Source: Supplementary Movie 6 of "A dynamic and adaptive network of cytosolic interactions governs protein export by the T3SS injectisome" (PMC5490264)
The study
The authors work on the type III secretion system (injectisome) of live Yersinia enterocolitica, a membrane-spanning machine that exports effector proteins. They ask where its soluble components (YscK, YscQ, YscL, YscN) are located and how they behave at the injectisome and in the cytosol.

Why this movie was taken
It belongs to a series of time courses of EGFP-YscQ and EGFP-YscL filmed at different exposure times. This one shows EGFP-YscL at the shortest exposure listed, 15 ms per frame, one frame every 95 ms; 16 frames would span about 1.4 s. YscL is described as the negative regulator of the ATPase YscN. The single grey channel should be EGFP fluorescence, brighter where there is more tagged YscL. The series was made by fluorescence microscopy of live bacteria. The field is a tiny crop (30 by 43 pixels), with no scale bar, clock or label seen in the frames shown. The exact strain background, secreting or non-secreting condition, and any image processing are not stated for this movie.

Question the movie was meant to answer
How is the EGFP-YscL signal distributed in the bacterium, and does its pattern stay the same or change from frame to frame at this exposure time?

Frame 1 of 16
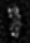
EGFP-YscL in this live *Yersinia enterocolitica* seems to be divided between spots along the cell margin and a faint interior pool. YscL belongs to the soluble cytosolic part of the type III secretion system. In other work, it links the ATPase YscN to YscQ, and through YscK to the membrane rings; YscN helps release effectors from their chaperones and unfold them for export. These soluble proteins also form complexes in the cytosol and, for YscQ at least, exchange with the pool at the injectisome. The movie asks whether the YscL pattern holds or shifts over about 1.4 s. Persistent spots would suggest anchored complexes, whereas freely diffusing ones should redistribute within a single 95 ms interval.

In this frame, YscL is concentrated in several unequal foci on both flanks of an elongated outline, strongest near one end and at one side of the other, with weaker, patchy signal between them. The peripheral foci are probably injectisomes or clusters of them at the envelope, and the weak interior signal may be cytosolic YscL. The narrower middle could mean a dividing cell or two adjoining cells, but without a membrane marker I can't tell. At 15 ms few photons are collected, so the dimmer patches may partly be noise; one frame cannot show which spots are stable.

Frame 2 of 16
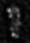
YscL stays concentrated at the same main sites after 95 ms, as expected if those molecules are held at injectisomes. The two foci on one flank near one end of the outline and the pair at the opposite end all reappear almost in place, whereas a freely diffusing cytosolic complex could cross much of a bacterium's width in that time.

The weaker YscL signal is less consistent. Along the other flank, a nearly continuous band now reads as two separate spots, and the faint patches in the middle have rearranged. Mobile cytosolic YscL passing through could do this, but so could photon noise at 15 ms, and two frames cannot separate them. The strongest focus looks brighter, but this is probably not recruitment: in other work, YscQ exchange at injectisomes takes around a minute, far longer than this interval.

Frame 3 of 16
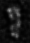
YscL holds its main peripheral sites for a third frame, now about 190 ms after the start, which strengthens the case that these molecules are anchored, probably at injectisomes. The two foci on one flank and the pair at the opposite end are still in place. The strongest focus has dimmed again, and the end pair is now nearly equal. Such quick reversal fits photon noise better than YscL loading and unloading. Bleaching alone would not explain it, since signal on the other flank has strengthened.

The weaker YscL signal near mid-length now lies mostly along both flanks, with a darker interior between them. Some of the patches I considered cytosolic may therefore be dim envelope-associated sites that noise blurs at 15 ms. A mobile cytosolic pool remains possible, because fast-moving complexes would spread into a faint haze, but no single moving particle can be followed here.

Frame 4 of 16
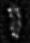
YscL keeps its main envelope sites through about 285 ms, and several dimmer sites now look persistent too. The two foci on one flank and the pair at the opposite end stay put, shifting by no more than about a pixel. The patch beside that end pair, diffuse a frame ago, is now a compact focus in nearly the same place. The opposite flank also keeps its chain of signal, with the part nearest the strongest focus now separating into two spots. Recurrence at fixed positions fits several injectisomes, or small clusters, holding different amounts of YscL, and supports reading many of the dim patches as envelope sites.

The strongest focus and the end pair brighten while parts of the opposite flank fade. This could suggest YscL moving between sites, but the strongest focus has already risen and fallen, so photon noise remains likelier. The interior stays dim, with no traceable particle, so any mobile cytosolic YscL is still unresolved.

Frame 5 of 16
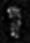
YscL holds its strongest envelope sites through about 380 ms, while signal in the interior near the end with the strongest focus rises by about 40% over the preceding frames. The space between the two flanks already held a weak haze; it now looks fuller, with a brighter band reaching across just inside that end. Mobile cytosolic YscL would add to such a haze, but a pool of many fast complexes should keep it fairly steady, so a sudden rise would need many of them to gather there at once. Photon noise in one 15 ms frame, over cytosolic YscL or dim sites on the envelope above and below focus, is at least as likely.

The two foci on one flank, the end pair and the mid-length site on the opposite flank all remain. The patch beside the end pair dims and breaks up, within the flicker of such weak sites, so it may still be a real envelope site. The strongest focus dims slightly, also within its earlier flicker, so YscL release from it cannot be inferred.

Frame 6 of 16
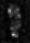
YscL in the interior near one end returns by about 475 ms to its earlier weak level, and the bright band that reached across it is gone, leaving faint patches. Dim, fixed injectisomes above or below focus would not brighten and fade in this way, but photon noise over a steady weak signal would. Mobile complexes could contribute, yet one rise and fall does not show YscL entering or leaving this region.

The large focus at that end and the end pair still hold YscL in place, one of the pair now the brightest site. Weaker sites fluctuate more: the second focus on the first flank fades sharply, a spot on the opposite flank sharpens, and the mid-length site there nearly disappears. The patch beside the end pair returns close to its earlier position, so it may be a real but dim envelope site that noise breaks up. These mixed changes give no evidence of YscL passing from one injectisome to another.

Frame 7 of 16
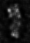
YscL reappears by about 570 ms at envelope sites that had seemed to be emptying, so the earlier fading was probably noise rather than injectisomes losing YscL. The second focus on the first flank is clear again, and the mid-length site on the opposite flank returns as a spot close to its former place. With the two sharper spots above it, that flank again carries a chain of foci. Return to the same positions is what anchored complexes would give when each 15 ms exposure samples few photons.

The strongest focus near one end holds steady, while the brighter member of the opposite end pair dims without moving. The patch beside that pair has smeared into a faint band reaching inward, and a weak signal at the far pole has switched sides. Mobile cytosolic YscL could produce both, but neither can be tracked as a moving particle, and the interior beside the strongest focus is dark.

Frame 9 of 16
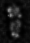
YscL remains held at its main envelope sites through about 760 ms, about half the movie, as anchored injectisome complexes would. The strongest focus, the second focus on the same flank, the lower spot across from it and the end pair all stay within about a tenth of the cell's width of their places. The second focus sharpens and brightens, but its earlier flicker argues against recruitment.

In the half with the end pair, weak YscL now lines both flanks around a darker interior. The patch I described as reaching inward has become a band along the flank, which favours dim, unresolved envelope sites over a passing cytosolic complex. The mid-length site opposite was compact 95 ms ago and now spreads along its flank. Near the other end, the upper spot on that flank has blurred into interior haze, which could be mobile cytosolic YscL or noise. The stretch between the two halves carries little YscL, as it has since about 285 ms, though still more than outside the cell. A dividing or adjoining pair of cells would suit this, but so would a length of envelope without injectisomes.

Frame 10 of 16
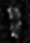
YscL returns to fixed envelope sites by about 855 ms, as expected if anchored complexes are sampled with few photons per 15 ms exposure. Opposite the strongest focus, the upper spot is distinct again and the interior beside it has darkened, so the haze I considered mobile YscL was more likely a dim envelope site blurred by noise. The mid-length site is also compact again, close to its earlier place.

The strongest focus holds, while the second focus on its flank dims and the lower spot across from it broadens, both shifting by only about a tenth of the cell's width. In the end pair one member brightens by about a third as the other fades slightly. That could look like YscL passing between neighbouring injectisomes, but each member has flickered this much before, sometimes together and sometimes not, so noise remains likelier.

The stretch between the two halves stays poor in YscL, as in the preceding frames. It could be envelope without injectisomes or a boundary between cells, and without a membrane marker this does not favour either.

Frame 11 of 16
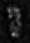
YscL still occupies the same main envelope sites at about 950 ms, and weak signal now crosses part of the YscL-poor stretch between the two halves. It joins the lower spot opposite the second focus to the mid-length site on the same flank, and brings the stretch back to about the level of the first three frames. The bridge bends inward between those sites, as envelope at a constriction might, but mobile cytosolic YscL or noise could also produce it in a single 15 ms exposure. This stretch is therefore not consistently empty of YscL, and its darkness is weak evidence for two cells.

The second focus becomes compact again, close to its last position, and the lower spot across from it sharpens, so their earlier blurring was not lasting loss from injectisomes. The focus that was strongest near that end dims in place, while one member of the opposite end pair stays brightest. Brightness varies more than position, which still fits anchored complexes sampled with few photons rather than YscL moving between injectisomes.

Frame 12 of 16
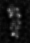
YscL still holds its main envelope sites at about 1,045 ms, while the signal that crossed the gap between the two halves has gone. So brief a bridge is unlikely to be a row of anchored injectisomes; mobile cytosolic YscL or noise explains it better, and it says little about a constriction.

Around the gap, the spot across from the second focus brightens at the outer edge of the cell, and the upper spot on that flank becomes compact, as discrete envelope complexes would. The second focus now stretches toward the first, its peak shifting by one to two pixels. An anchored injectisome should not slide that far in 95 ms, so I suspect added signal from a dim neighbouring site or a passing YscL complex, or noise.

The brighter member of the end pair holds steady for a second frame. Between it and the gap, weak YscL regroups into faint patches on both flanks, with no particle that can be followed.

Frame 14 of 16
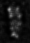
YscL is still held at the same envelope sites at about 1,235 ms, and the second focus has returned to a compact peak near its usual place. A faint trail links it to the first focus, close to where it stretched earlier, but no separate YscL site stands out there. Noise between two neighbouring foci probably explains the trail, and the second focus did not slide away.

The spot across from the second focus smeared inward and then re-formed near its earlier position, and the upper spot on that flank also blurred and sharpened again. The first focus brightened over two successive intervals, but within its earlier flicker, so I would not call it YscL recruitment. The end pair stays in place while its brighter member broadens and dims.

Between the flanks, just beyond the YscL-poor stretch, faint signal spreads across. Mobile cytosolic complexes could produce this haze, but no particle can be followed, so exchange with the anchored pool remains untested.

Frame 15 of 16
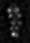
YscL remains anchored at its main envelope sites at about 1,330 ms, and weak signal in the half with the end pair gathers into four compact spots, two toward each flank. Each lies close to a patch seen in several earlier frames, so dim injectisomes blurred by low photon counts probably account for much of that signal. The haze I considered mobile YscL partly resolves into one of these spots, which weakens that reading, although this spot sits slightly inside the flank.

One member of the end pair becomes over 40% brighter without moving, while its neighbour dims and merges with its edge. Transfer between injectisomes is possible, but single-frame swings of comparable size have occurred in both members, and YscL loading within 95 ms is unlikely.

The trail between the first and second foci has gone, as a noise fluctuation would. Across from the first focus, the upper spot spreads inward again, from noise or passing YscL.

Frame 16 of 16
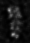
YscL ends the movie, at about 1,425 ms, on the same main envelope sites it occupied at the start, as anchored injectisome complexes would. The first and second foci and the end pair hold their places. The pair's brighter member loses last frame's sharp gain while its neighbour separates again, so that gain was flicker, not YscL loading.

The four weaker spots in the half with the end pair persist less clearly. On one flank, two now join, including the spot that sat slightly inside it, which modestly favours dim, noise-blurred envelope sites over interior YscL. Across from the first and second foci, the two spots spread into a nearly continuous chain, which could be unresolved sites or passing complexes.

Over 1.4 s, YscL keeps the same pattern, and total signal falls by only a few percent. The flicker is what counting few photons would give: it scales with each site's brightness as counting noise does and mostly does not carry over from one frame to the next. In other work about a quarter of YscL is mobile in the cytosol (PMC9769973), but no particle could be followed here, and the movie is too short to test minute-scale exchange.

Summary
In other work, YscL links the ATPase YscN to YscQ on the cytosolic side of the injectisome, and these soluble components also form mobile cytosolic complexes; single-molecule tracking found about 73% of YscL stationary and the rest diffusing (PMC9769973). Here EGFP-YscL stays concentrated at a few sites along the bacterial margin: two foci on one flank near one end, signal across from them, and a pair at the opposite end. All are present at 0 ms and again at 285, 760, 1,045 and 1,425 ms, usually within a tenth of the cell's width, as anchored injectisomes or clusters would be. The second focus fades at 475 ms and stretches at 1,045 ms, but recovers its compact shape and place.

Brightness varies more than position. Foci dim and recover within one or two intervals, and total signal falls by only a few percent. The flicker scales with brightness as photon counting does and mostly does not carry over between frames, so it needs no YscL loading or release. Weaker signal is less settled: interior haze near one end rises at 380 ms and is back to its usual level by 475 ms, and a bridge along one flank crosses the mid-length stretch most clearly at 950 ms. Mobile YscL could add to both, but noise is enough.

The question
The movie answers this partly. YscL is distributed mainly as unequal peripheral foci, with weaker signal along the flanks and a faint interior. The pattern keeps its positions for 1.4 s, as frames 1, 4, 9, 12 and 16 show, and averages of the first and second halves of the movie match closely. Individual frames differ mainly in intensity and in how the dim patches look: frame 9 shows weak YscL lining both flanks, frame 12 more separate patches, and frame 16 broader signal opposite the first two foci. The paper's 40 ms movie of EGFP-YscL, in what looks like another cell, also shows fixed foci and flickers less, as longer light collection should give.

It does not establish how much of the faint interior signal is diffusing YscL. Complexes moving at the published rates would blur within a 15 ms exposure and cross much of a cell between frames, leaving only haze, and envelope sites above and below focus would add to it. Frame 5 has the largest interior rise, but it is not clearly beyond noise. Exchange at injectisomes and YscN regulation are untested.

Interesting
First, YscL sites differ persistently: the first focus and the brighter end-pair member usually exceed the flank sites. The strong ones could hold several injectisomes, or more YscL each. I am fairly confident of the difference, not its cause; counting EGFP molecules and super-resolution imaging with a membrane-ring marker would test it.

Second, YscL is sparse near mid-length, with foci on both sides, clearest in frame 9. This could mark a division site or the junction of two cells, or just envelope lacking injectisomes. Confidence is low because faint signal stays above the level outside the cell throughout, and in frames 1 to 3 and 11 it is stronger; a membrane dye and division-protein marker would help.

Third, the end-pair members sometimes change brightness in opposite directions while staying put. Over 16 frames the opposition is weak (correlation about −0.3) and not clearly beyond chance, so independent noise or EGFP blinking is likeliest, and YscL transfer is unlikely at this speed. Correlating intensities over many cells, with fixed-cell controls, would test coupling; photobleaching one member could then reveal slower exchange.

